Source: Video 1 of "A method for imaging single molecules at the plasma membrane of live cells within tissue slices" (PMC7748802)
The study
The authors develop a way to image and track single fluorescently labelled membrane proteins in live cells and in fresh heart slices, using M2 muscarinic acetylcholine receptors as the test protein.

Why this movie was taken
It is a control in a cultured cell line. Live HL-1 cells (an atrial cardiomyocyte line) carry Cy3B-telenzepine, a tight-binding fluorescent ligand of muscarinic receptors, so small spots report labelled receptors. The basal surface, next to the coverslip, was imaged by TIRF. The apical (upper) surface, 2-3 µm above the coverslip, was imaged with an oblique laser beam below the critical angle. There are two panels side by side; the left is probably basal and the right apical, but the panels are not labelled. Colour appears to be a pseudocolour intensity scale (black/blue low, red/white high); no key is given. The printed clock runs from 0.00 to 14.95 s over 300 frames, about 0.05 s apart. Scale bar 10 µm.

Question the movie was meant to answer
How do labelled receptors move on the basal and on the apical membrane, and how do the two compare?

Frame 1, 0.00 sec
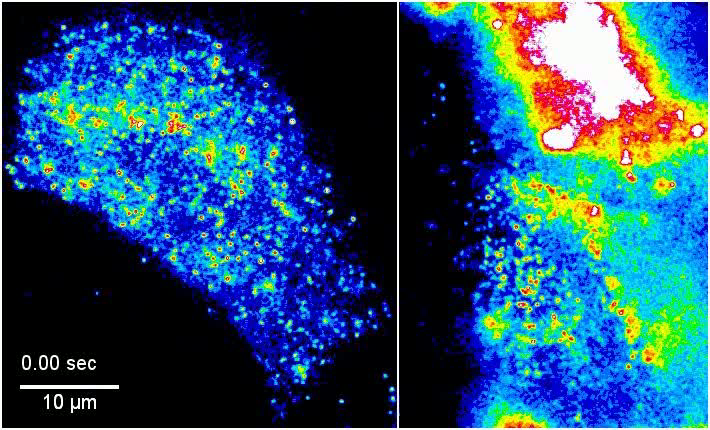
HL-1 cells come from atrial muscle, where M2 muscarinic receptors sit in the plasma membrane. When acetylcholine from the vagus binds, they activate Gi proteins, which slow the heartbeat partly by opening GIRK potassium channels. Here Cy3B-telenzepine, a tightly bound antagonist, marks the receptors without activating them, so the movie should report how inactive receptors travel. In other work, M2 receptors diffuse laterally in the lipid bilayer and can pair transiently. The experiment asks whether the membrane facing the glass, where adhesion might hinder receptors, lets them move as freely as the upper membrane.

At this first moment, receptors are spread over nearly the whole footprint of the presumed basal membrane, as hundreds of separate spots reaching the cell's margins. Brighter patches across the cell's broader end probably contain several receptors too close to resolve, though endocytic vesicles near the membrane could look similar. On the presumed apical side, distinct spots lie mainly near one cell edge, and brighter aggregates form an irregular arc farther in, perhaps a membrane fold or cell border. Elsewhere, haze and a saturated region probably reflect thicker cell material or fluorescence outside focus, so receptor densities on the two surfaces cannot be compared directly. One frame cannot reveal mobility.

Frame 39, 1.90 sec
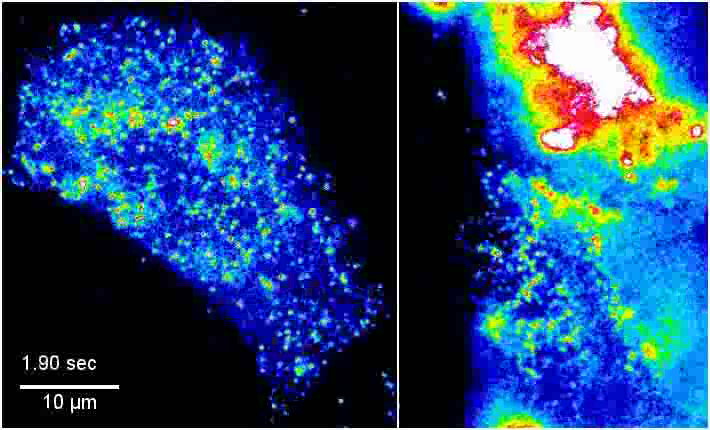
Receptors on both surfaces are wandering laterally through the bilayer. Within 1.9 s the fine pattern of single spots is reshuffled, while the cell margins hold still, so the cell itself is not crawling or contracting. Followed from one 0.05 s frame to the next, the resolvable spots spread at about 0.09 µm²/s (range 0.08-0.11) on the presumed basal membrane and 0.14 µm²/s (0.11-0.18) on the presumed apical one. These are close to the 0.13 µm²/s reported for M2 receptors under HL-1 cells (PMC3605596). At this speed a receptor covers roughly 0.9 µm in 1.9 s, about the gap between resolved neighbours. The basal value includes stationary spots, so the small difference need not mean that glass slows mobile receptors.

Not every receptor moves freely. The brighter basal patches and parts of the apical arc stay in place, as crowded receptors, vesicles or membrane folds would. A few spots along the basal cell's edge also barely shift; they may be trapped receptors or ligand stuck to glass.

Apical spots, the arc and the surrounding haze dim together, by about a fifth, with milder basal dimming. Cy3B photobleaching fits best, since telenzepine unbinds slowly and internalization would not fade the haze too.

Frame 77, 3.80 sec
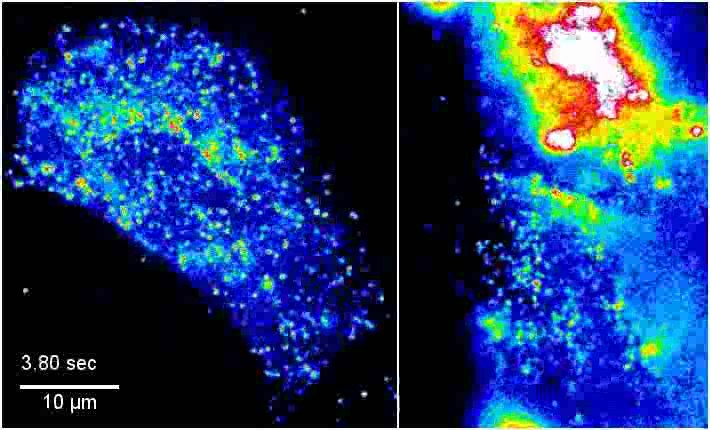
Receptors keep mixing laterally within membrane regions that themselves persist. On the presumed basal surface, the spot pattern is redrawn again, yet a brighter band across the broad end still curves around a dimmer centre. If receptors pass through this band, it probably marks a lasting local property: membrane lying closer to the glass, where TIRF excites more strongly, extra folds, or brief trapping. Underlying vesicles or cell autofluorescence could contribute.

Not all the bright basal patches are as stable as I suggested earlier: one near the concave margin has largely dispersed, as chance crowding would. Near the apical edge, several bright spots line up in a short row at about 2.1 s, and the row has broken up by 2.55 s, although a spot at its inner end is still there. A brief chance alignment of separately moving receptors explains this best.

The apical arc and haze continue to fade gradually, consistent with Cy3B bleaching. Over this interval the followed spots spread at about 0.11 µm²/s on the basal side and 0.14 µm²/s on the apical side, with overlapping ranges, so neither surface is clearly faster.

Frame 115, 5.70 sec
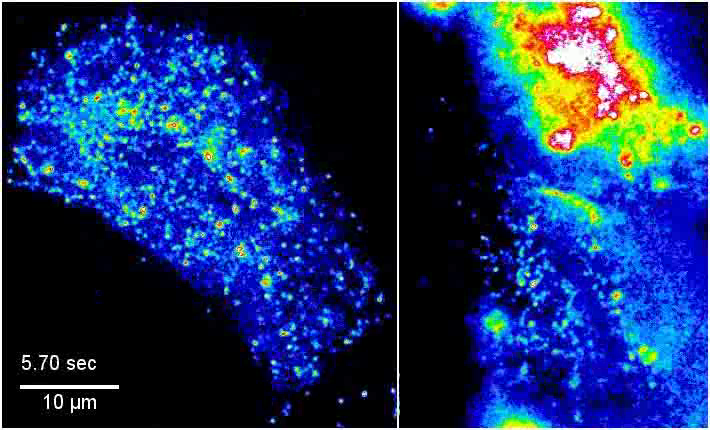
Most receptors keep diffusing, but a slower minority now stands out on the presumed basal membrane. Several bright spots, at the concave margin, along the band and near the far margin of the broad end, sit where they were 1.9 s ago while the dimmer pattern around them is redrawn. They are probably receptors held at clathrin-coated pits, adhesions or the cortical cytoskeleton, or carried in vesicles just under the membrane. Fluorophore stuck to the glass could look the same: off-cell spots beyond the narrow end also stay fixed, which argues against sample drift. Another diffuse patch, near the narrowing waist, has broken up into separate spots, as chance crowding would.

On the presumed apical side, the beaded arc now reads as a thinner, smoother curve in the same place. This favours a fixed fold or cell border, with some of the beads having moved off or bleached. The saturated region shrinks further, consistent with continued Cy3B bleaching.

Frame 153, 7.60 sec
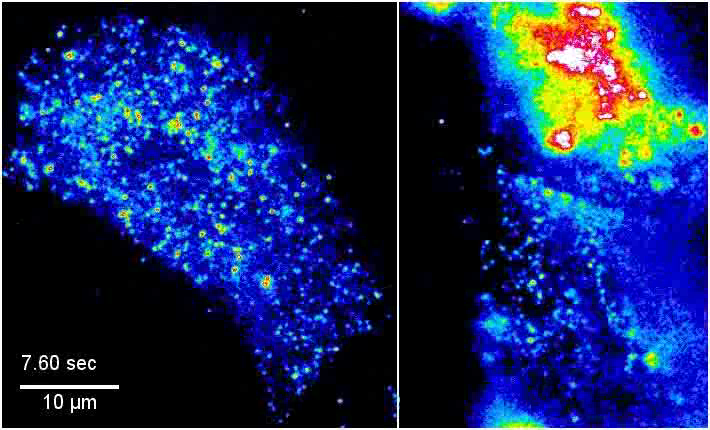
A receptor-rich site at the basal cell's waist gains signal while most spots on both surfaces keep rearranging. This patch, about 1.5 µm across, stays in place throughout these 1.9 s and its peak brightens from about 6.8 s, although the rest of the basal membrane is dimming. Bleaching cannot add signal, so more receptors have probably gathered there, or a vesicle or the membrane itself has come closer to the glass. Several smaller spots near the concave margin are also held; a single receptor diffusing freely would have wandered visibly.

The presumed apical membrane has stationary spots too: a pair of small spots beside the bright patch deep in the cell keeps its position to within a few tenths of a micrometre. As this focus lies above the coverslip, they are probably not ligand on glass, but may be slowed receptors, a fold or vesicles. By contrast, a bright spot nearer the edge that lingers for about 1 s scatters by some 0.26 µm, about what free diffusion allows, so it need not be trapped.

The apical arc loses its sharp line within about a second, becoming a broader, dimmer band with separate spots. I gave too much weight to a fixed fold: receptors dispersing, bleaching or a small shift in membrane height would also fit. A fixed off-cell spot beyond the basal cell's narrow end keeps constant brightness and then vanishes in one step at 6.3 s, as a single fluorophore on glass would when it bleaches or detaches.

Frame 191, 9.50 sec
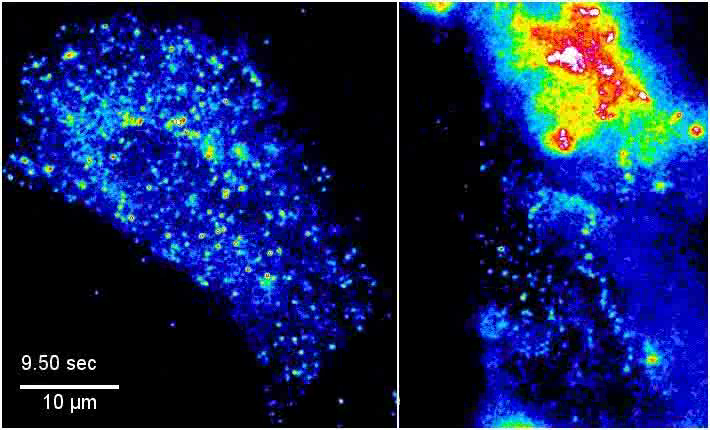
Labelled receptors are lost unevenly along the presumed apical band while others go on diffusing around it. From about 8.3 s, signal at both ends of the band falls by some 40% but its middle by only about 10%, so the band shortens into a cap with short arms. The beaded line running from it deeper into the cell is not new: it follows roughly the course of the arc's deeper limb seen at the start, and stands out more clearly now that the surrounding haze has dimmed. Patches on either side, including one at the cell edge, stay in place, so sample drift is unlikely.

A slight change in membrane height at the ends, receptors spreading out of them, or bleaching of receptors that are not replenished could each produce this. A fold or ruffle flexing through the beam's focus is possible, but nothing here shows membrane moving sideways.

On the presumed basal membrane, the long-held waist spot weakens unevenly into a looser patch: a cluster bleaching or partly releasing its receptors. Spots near the concave margin remain held. Further apical dimming matches continued Cy3B bleaching. A second off-cell spot on the glass, fixed and bright since the start, switches off abruptly, about when the view ends.

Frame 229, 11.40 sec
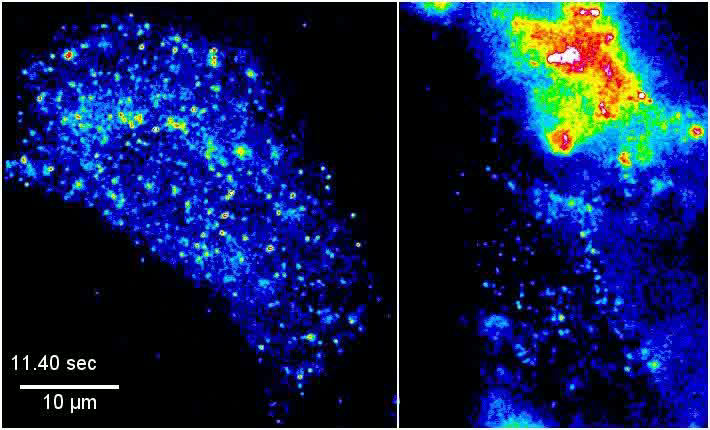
Receptors on the presumed apical membrane keep moving along a contour that holds its place. The beaded line below the cap follows nearly the same course throughout these 1.9 s, while its individual beads shift, brighten and vanish. It runs between membrane with resolvable spots and a smoother haze, so it is probably where the membrane steepens through focus, or a cell border, lining up receptors in projection. The cap changes only modestly, which gives no sign of an active ruffle.

Deeper along this contour, a bright spot that had been there since the start disperses into its patch within about 0.6 s; a compact spot there at 11.40 s may be a new encounter rather than the same receptors.

On the presumed basal membrane, the band persists as spots reshuffle. One bright spot near the broad end's margin remains, probably held, whereas the waist cluster has faded to a faint patch, by bleaching or release. Apical haze dims further, consistent with Cy3B bleaching, and leaves only about twenty resolvable apical spots per frame, so mobility there is now less well sampled than on the basal side.

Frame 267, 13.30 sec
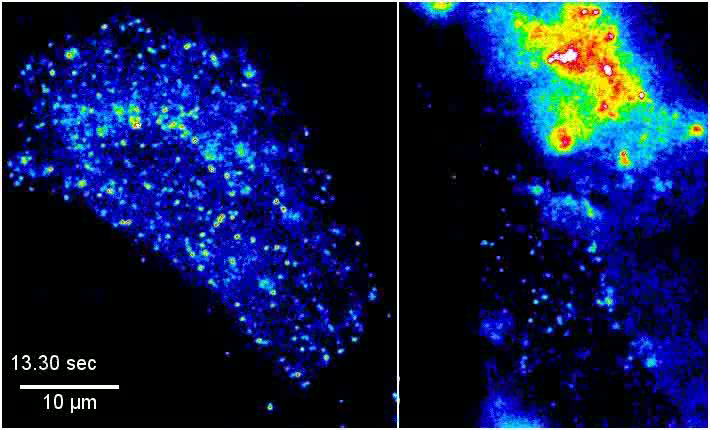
Labelled receptors on the presumed apical membrane gather at particular sites along the beaded contour while their neighbours keep diffusing. Midway along it, from about 12.05 s, a cluster of spots occupies an area roughly 1 µm across; the brightest member changes place within it and its signal rises and falls, as beads above it change and thin out. Several receptors, or successive visitors, fit this better than one trapped molecule. Deeper along the contour, the compact spot I called a possible new encounter brightens from about 12.0 s, holds for nearly a second and then weakens from about 12.9 s. Both sites may be where the cortical cytoskeleton, a clathrin-coated pit or a small fold detains receptors, or where sloping membrane merely superimposes them; a vesicle would look similar. The cap barely changes shape.

On the presumed basal membrane, spots reshuffle within the lasting band, while the held spot near the broad end's margin dims, probably by bleaching. At the very tip of the narrow end, a spot brightens by about 12.5 s and stays within a few tenths of a micrometre through 13.30 s. It lies where the cell's thin tail showed faint signal at the start, so it could be a receptor held there as well as ligand on the glass.

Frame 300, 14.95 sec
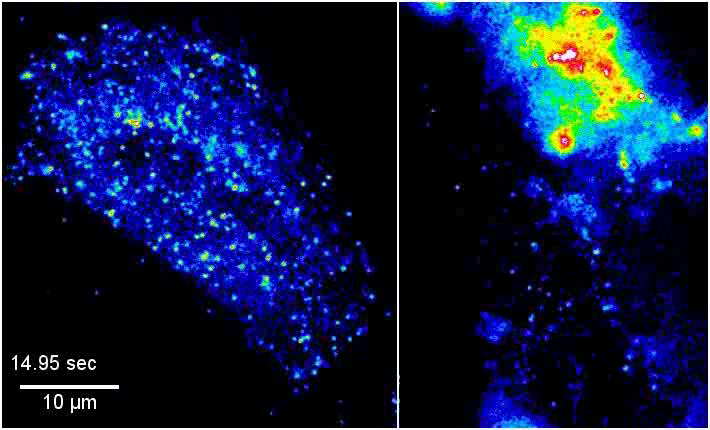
A receptor-rich site on the presumed apical membrane loses much of its signal, while one on the presumed basal membrane regains it. Midway along the apical contour, the bright spots keep to an area about 1 µm across, shine most strongly at 14.0-14.6 s, and leave only weaker spots by about 14.8 s. Several receptors gathered there, some then escaping or bleaching, would explain this; successive visitors or a vesicle leaving focus remain possible. The cap and its side arm fade gradually through the interval, no faster than the rest of the apical membrane, so bleaching suffices.

On the basal side, spots keep reshuffling around the dimmer centre, one bright site in the band persists, and bright spots reappear at the waist patch from about 13.8 s. Because most basal receptors have been bleaching, this return suggests that receptors revisit the site, though dye blinking could do the same. The spot at the narrow end's tip fades after about 14.3 s.

Over the whole recording, followed spots spread at about 0.10 µm²/s on the basal side and 0.12 µm²/s on the apical side. Leaving out stationary spots gives about 0.12 and 0.13. Contact with glass therefore does not measurably slow most basal receptors. Both surfaces keep a held minority, better sampled on the basal side.

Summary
M2 muscarinic receptors move laterally in the HL-1 plasma membrane, where acetylcholine would normally make them activate Gi. Here Cy3B-telenzepine, an antagonist, labels them, so the spots should report inactive receptors. From 0.00 to 14.95 s, most spots on the presumed basal and apical membranes keep rearranging while the cell margins stay put. Their mean squared displacement grows almost linearly over 0.3 s, as free diffusion predicts.

A minority are held. Some 40 basal sites, many near the margins, keep a spot within about 0.15 µm for a second or more, some repeatedly. On the apical side, a pair of spots deep in the cell stays fixed, and a cluster about 1 µm across gathers midway along a beaded contour from about 12.05 to 14.6 s. A basal band also persists around a dimmer centre as spots within it change, probably reflecting local membrane geometry or brief trapping.

The apical arc thins by 5.70 s, broadens by 7.60 s and shortens to a cap by 9.50 s; the beaded contour below it is present from the start. Receptor rearrangement, bleaching or a height change could explain this; active ruffling is not established. Both surfaces dim, the apical one more strongly, mostly through probable Cy3B bleaching.

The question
The movie largely answers it. Resolvable spots spread at about 0.10 µm²/s on the basal membrane (range 0.09-0.11) and 0.12 µm²/s on the apical (0.11-0.14). Without stationary spots the values are about 0.12 and 0.13, close to the 0.13 µm²/s reported for HL-1 cells by TIRF (PMC3605596). Glass contact therefore does not measurably slow most basal receptors; any difference is small.

The limits are real. Only well-separated spots can be followed, the frames are compressed, and resolved apical spots fall from about 70 to 14 per frame, so late apical values are uncertain. This is one recording, and the unlabelled panels leave the surface assignments inferred. Some fixed spots may be ligand on glass: two off-cell spots never moved, and one vanished in a single step. Yet the basal held sites lie under the cell and none were found on a large area of bare glass, so nonspecific sticking probably does not explain most of them.

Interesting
1. The basal waist patch lasts all 15 s: it brightens at 6.8-8.2 s, is faint by 11.4 s, and regains bright spots from about 13.8 s. It may be a recurrent trapping site, such as a clathrin-coated pit or cytoskeletal corral. Confidence is moderate that the site recurs, low for the cause, since blinking or chance visits could do this. Test by mapping dwell sites against labelled clathrin and actin, then perturbing each.

2. The basal band outlasts the spots within it. It could mark closer adhesion, folded membrane or a domain that slows receptors. Persistence is fairly certain; the cause is not. Test with an inert membrane dye, variable-angle TIRF and local diffusion maps: a dye showing the same band would favour geometry.

3. In the thick, hazy region of the apical panel, several compact bright bodies keep their positions for as long as they can be told from the saturated surroundings. They may be endosomes or lysosomes holding ligand, or autofluorescent granules. Confidence in their fixity is high, in their identity low. Test with unlabelled cells, excess unlabelled antagonist and organelle markers.

